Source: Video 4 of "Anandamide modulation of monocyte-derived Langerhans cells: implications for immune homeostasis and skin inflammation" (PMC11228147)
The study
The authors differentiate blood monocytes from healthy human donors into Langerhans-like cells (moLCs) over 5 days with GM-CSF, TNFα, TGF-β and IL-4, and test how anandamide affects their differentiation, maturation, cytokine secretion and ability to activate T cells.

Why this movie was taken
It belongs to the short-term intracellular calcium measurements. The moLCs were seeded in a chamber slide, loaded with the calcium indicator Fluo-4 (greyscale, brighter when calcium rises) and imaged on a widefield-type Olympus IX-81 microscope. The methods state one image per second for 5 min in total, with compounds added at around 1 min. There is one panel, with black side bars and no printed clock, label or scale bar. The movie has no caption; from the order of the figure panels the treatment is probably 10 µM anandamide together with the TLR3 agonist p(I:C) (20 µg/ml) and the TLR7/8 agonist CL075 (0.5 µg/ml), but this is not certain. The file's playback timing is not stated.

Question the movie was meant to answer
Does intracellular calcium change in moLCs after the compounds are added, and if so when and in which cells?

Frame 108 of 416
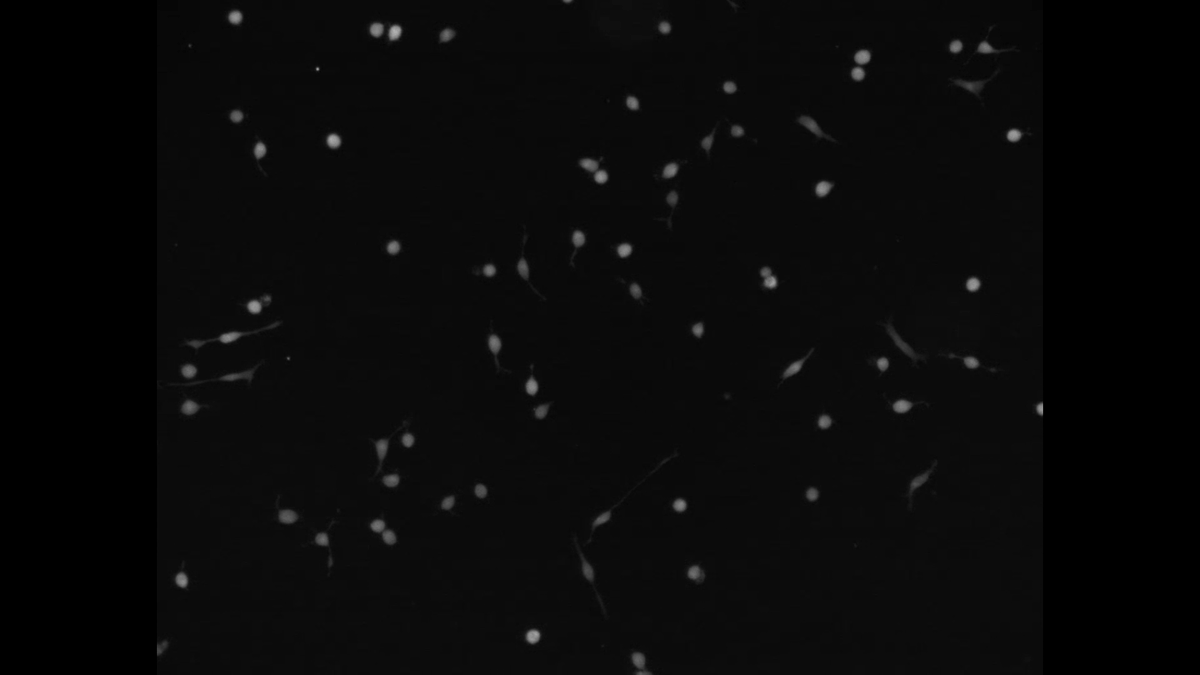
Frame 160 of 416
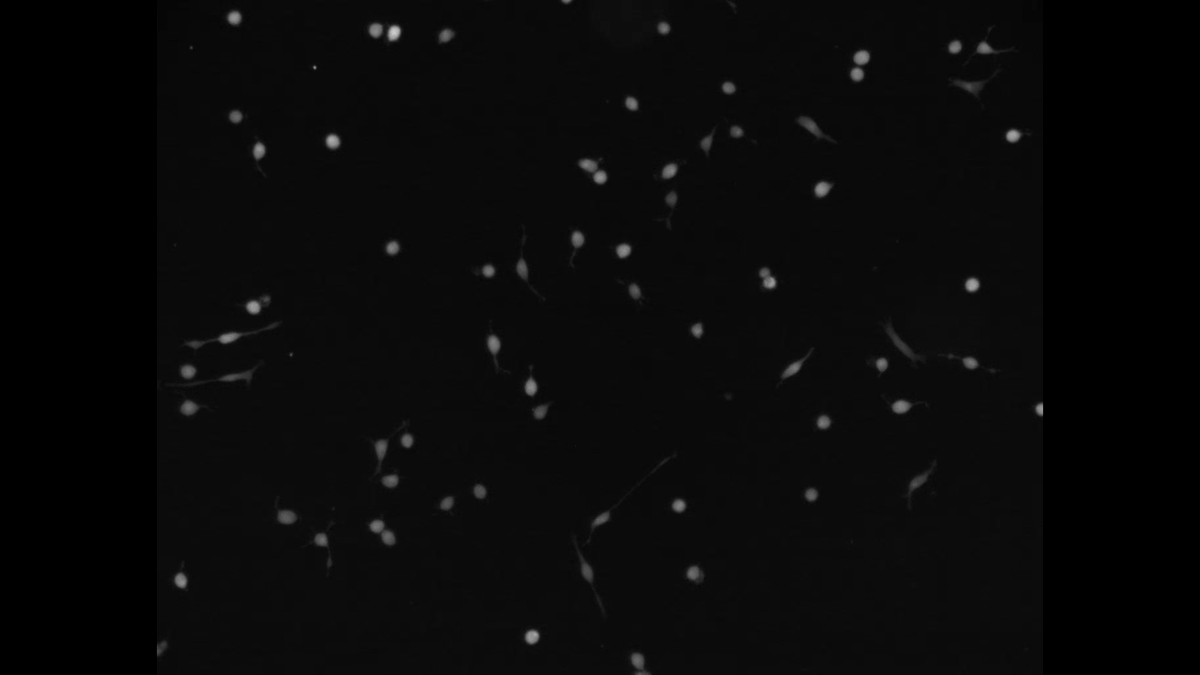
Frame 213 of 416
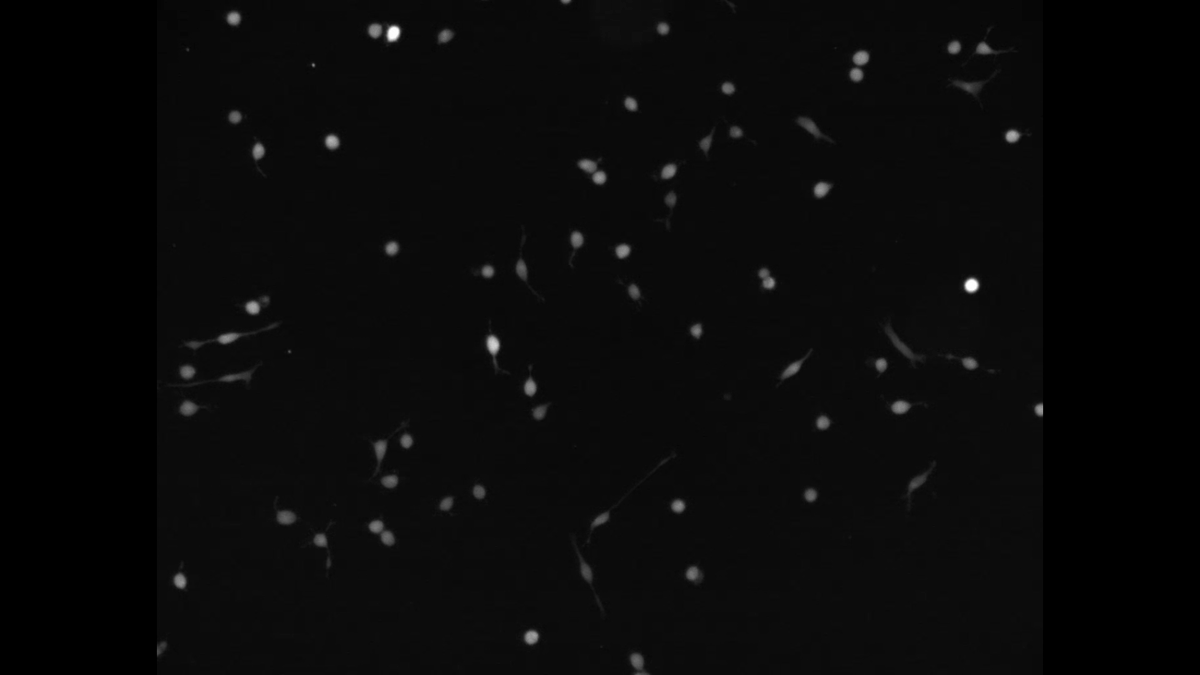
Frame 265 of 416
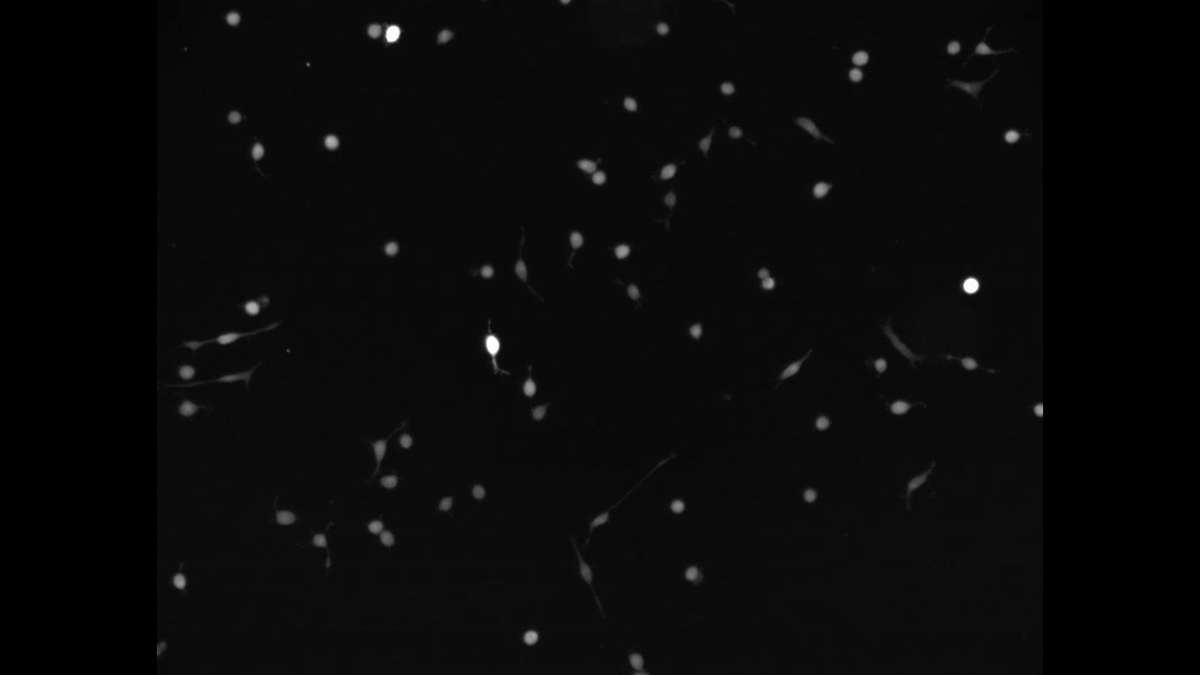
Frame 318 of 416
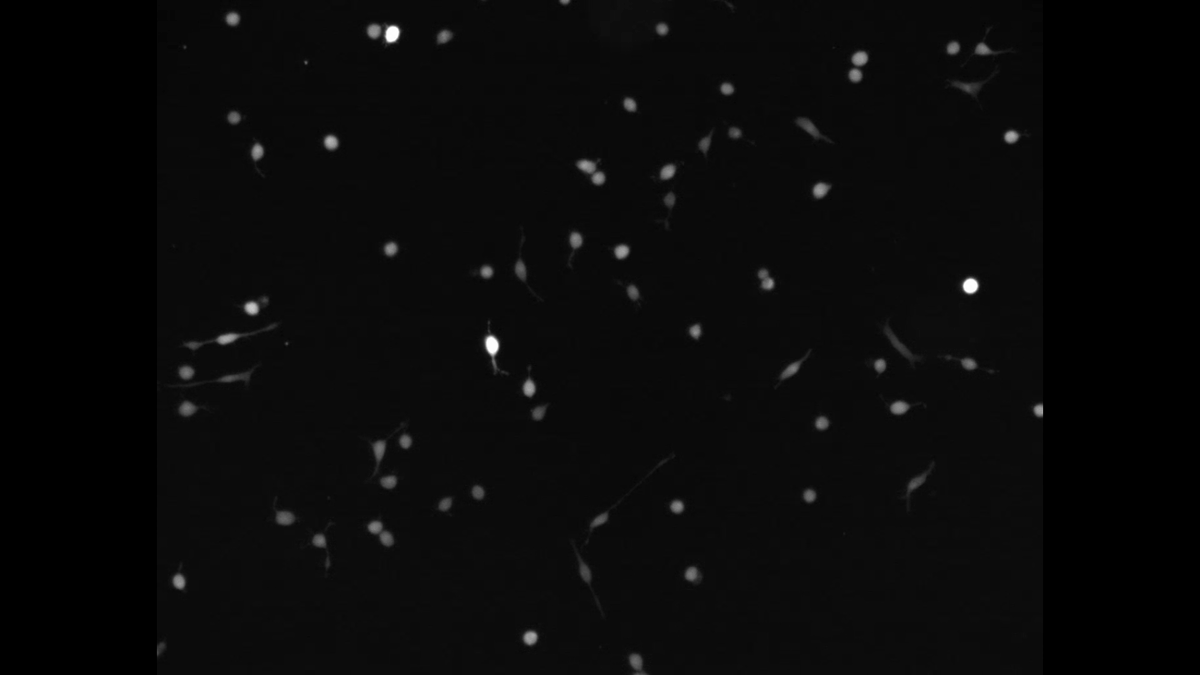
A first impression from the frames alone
Calcium rises as a long shallow foot, then a steep climb, then lasting elevation, with no return to baseline. Seen: all seven creep slowly before steepening, most clearly in the isolated round cell (about a quarter up by 187, steep after 195) and the fourth responder (47% up at 318, steep after 340). None returns to baseline. Known: IP3-driven responses usually show a fast spike, decay or oscillation, and finite stores are normally cleared. Inference: each cell may cross a point where entry or calcium-induced release outruns pumping, a self-amplifying switch. Slow membrane leak followed by pump failure would look the same. Fluo-4 nonlinearity and clipping could exaggerate the steepness and hide the peak.

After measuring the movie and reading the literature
Late calcium rises peak, then only partly fall
In two movies probably given anandamide, 18 Langerhans-like cells showed a late, accelerating calcium rise and none was back at its starting level when filming ended, but the flat plateau is a saturation effect, the slow start is clear in only some cells, and the authors' own figure already plots the shape.

The claim that all seven cells share a foot, a steep climb and a plateau does not survive. A two-component rise is clearly needed in 3 of the 7, and in 8 of 18 strong cells across Videos 4 and 2; the other 10 are undecided or fit one exponential. The isolated cell, offered as the clearest example, is nearly flat and then follows one exponential. The plateau is clipping.

What survives is a late calcium rise in a minority of cells. Langerhans-like cells probably given anandamide do not answer at once. After a cell-specific lag their Fluo-4 signal accelerates: the isolated cell stands at 1.28 of baseline at frame 187 and 1.75 at 205, the touching-pair cell at 1.46 at 318 and 2.93 at 370. The movie holds about 195 distinct images, about 1 s each, and addition falls near 17 s. Segments ending above 1.5 of baseline number 13/65, 9/71, 0/99 and 0/117 in Videos 4, 2, 1 and 3. This is one movie per condition, with treatments inferred from panel order.

None of the 18 cells returns to baseline. Four of the named seven had peaked and lost 15-50% of the rise in unclipped edge signal; three were still at or near maximum when filming ended. Unclipped processes of one cell confirm the fall.

The foot, where present, is partly shared with controls, which also creep, but it is not merely that: slopes above 0.0016 per s occur in 4/99 vehicle and 0/117 TLR-ligand segments, against 12/65 and 15/71 in the probable anandamide movies. Some of the creep is therefore probably response.

A self-amplifying switch remains untested. Accelerating growth is compatible with it, but there is no common threshold, some creeping cells never climb, and foot slope does not predict climb time. Injury is also untested. Shapes persist with no dye plume in five cells examined, and 7-AAD staining is low after anandamide culture (Fig 1A), but no acute viability dye was used. Calcium-free medium, channel blockers and a viability dye would be needed; no such movie exists here.

The source paper plots the shoulder, climb, peak and incomplete fall in Fig 3B and 3D and calls them delayed transients in few cells. Prolonged decay after anandamide is known in TRPV1-expressing cells (PMC5478686). Only a modest kinetic refinement is left, so interest is low.

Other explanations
1. Threshold switch (first reader), about 20%. For: marked acceleration; fast creep enriched in anandamide movies. Against: knee levels vary, 1.09-1.45 in the named cells; of segments above 1.1 at 100 s, 4 of 13 (Video 4) and 6 of 14 (Video 2) were not classed as steep, while 6 and 4 steep ones were below 1.1 then; foot slope does not predict climb time (rho -0.25, P=0.37; rho 0.30, P=0.35). These counts include fragments and some late detections near the drift jump. Cell-specific thresholds are not excluded.
2. Membrane leak or pump failure, about 20%. For: incomplete recovery; no acute viability dye; slow dye loss could mimic the fall. Against: outlines and processes kept and no dye plume in the 5 cells examined; 7-AAD-positive cells after anandamide culture about 3% versus about 2% control and about 59% killed control (Fig 1A), though on a days scale, not minutes.
3. Display clipping: certain for the plateau, under 5% for the steep climb. One-site Fluo-4 binding compresses high signals rather than steepening them (established knowledge); an unknown display curve could alter shape, but Fig 3 shows the same course.
4. Focus or stage drift: may add to the creep and late jump; under 5% for 2-4x rises in single cells.

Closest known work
Nearest: PMC11228147 (source, opened): same experiment and curve shape plotted in Fig 3B and 3D; not discussed as two phases or incomplete recovery. Nearest outside: PMC5478686 (opened, passages only): anandamide in TRPV1-expressing neurons and transfected COS-7 cells, ratiometric; large responses with decay prolonged relative to capsaicin. Same: slow recovery. Different: cell type and TRPV1 dependence; I found no passage on a slow foot. PMC3152771 and PMC1097754 were seen as search abstracts only, not opened (delayed oscillations in synoviocytes; fast release then sustained influx in microglia). What is left: only the quantification (final time constants, partial fall, how many cells need two components).

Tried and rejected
A common foot-and-climb in all seven: rejected (3 of 7 clearly). A sharp knee: a smooth exponential on a creep fits better in most cells, but not all (cells 40, 50, 59, 66 and 71 favoured the broken line). Common threshold: not found. Foot as predictor of climb time: none. My earlier claim that the foot is mostly unspecific: withdrawn after comparing slopes with controls. Automatic slope detection: not used as a responder count, since it flagged 5 of 99 objects in Video 1, none above 1.5x at the end, and several in Video 4 at the drift jump. First segmentation included border and dim debris, filtered. Spindle and cell 47 fits gave a negative creep, against a foot there. The labelled overlay in a check failed to draw, so the merging of fragments is by coordinates only. Video 3 is heavily compressed (26 clearly distinct frames by my threshold), which could hide small changes but not 2-4x rises.

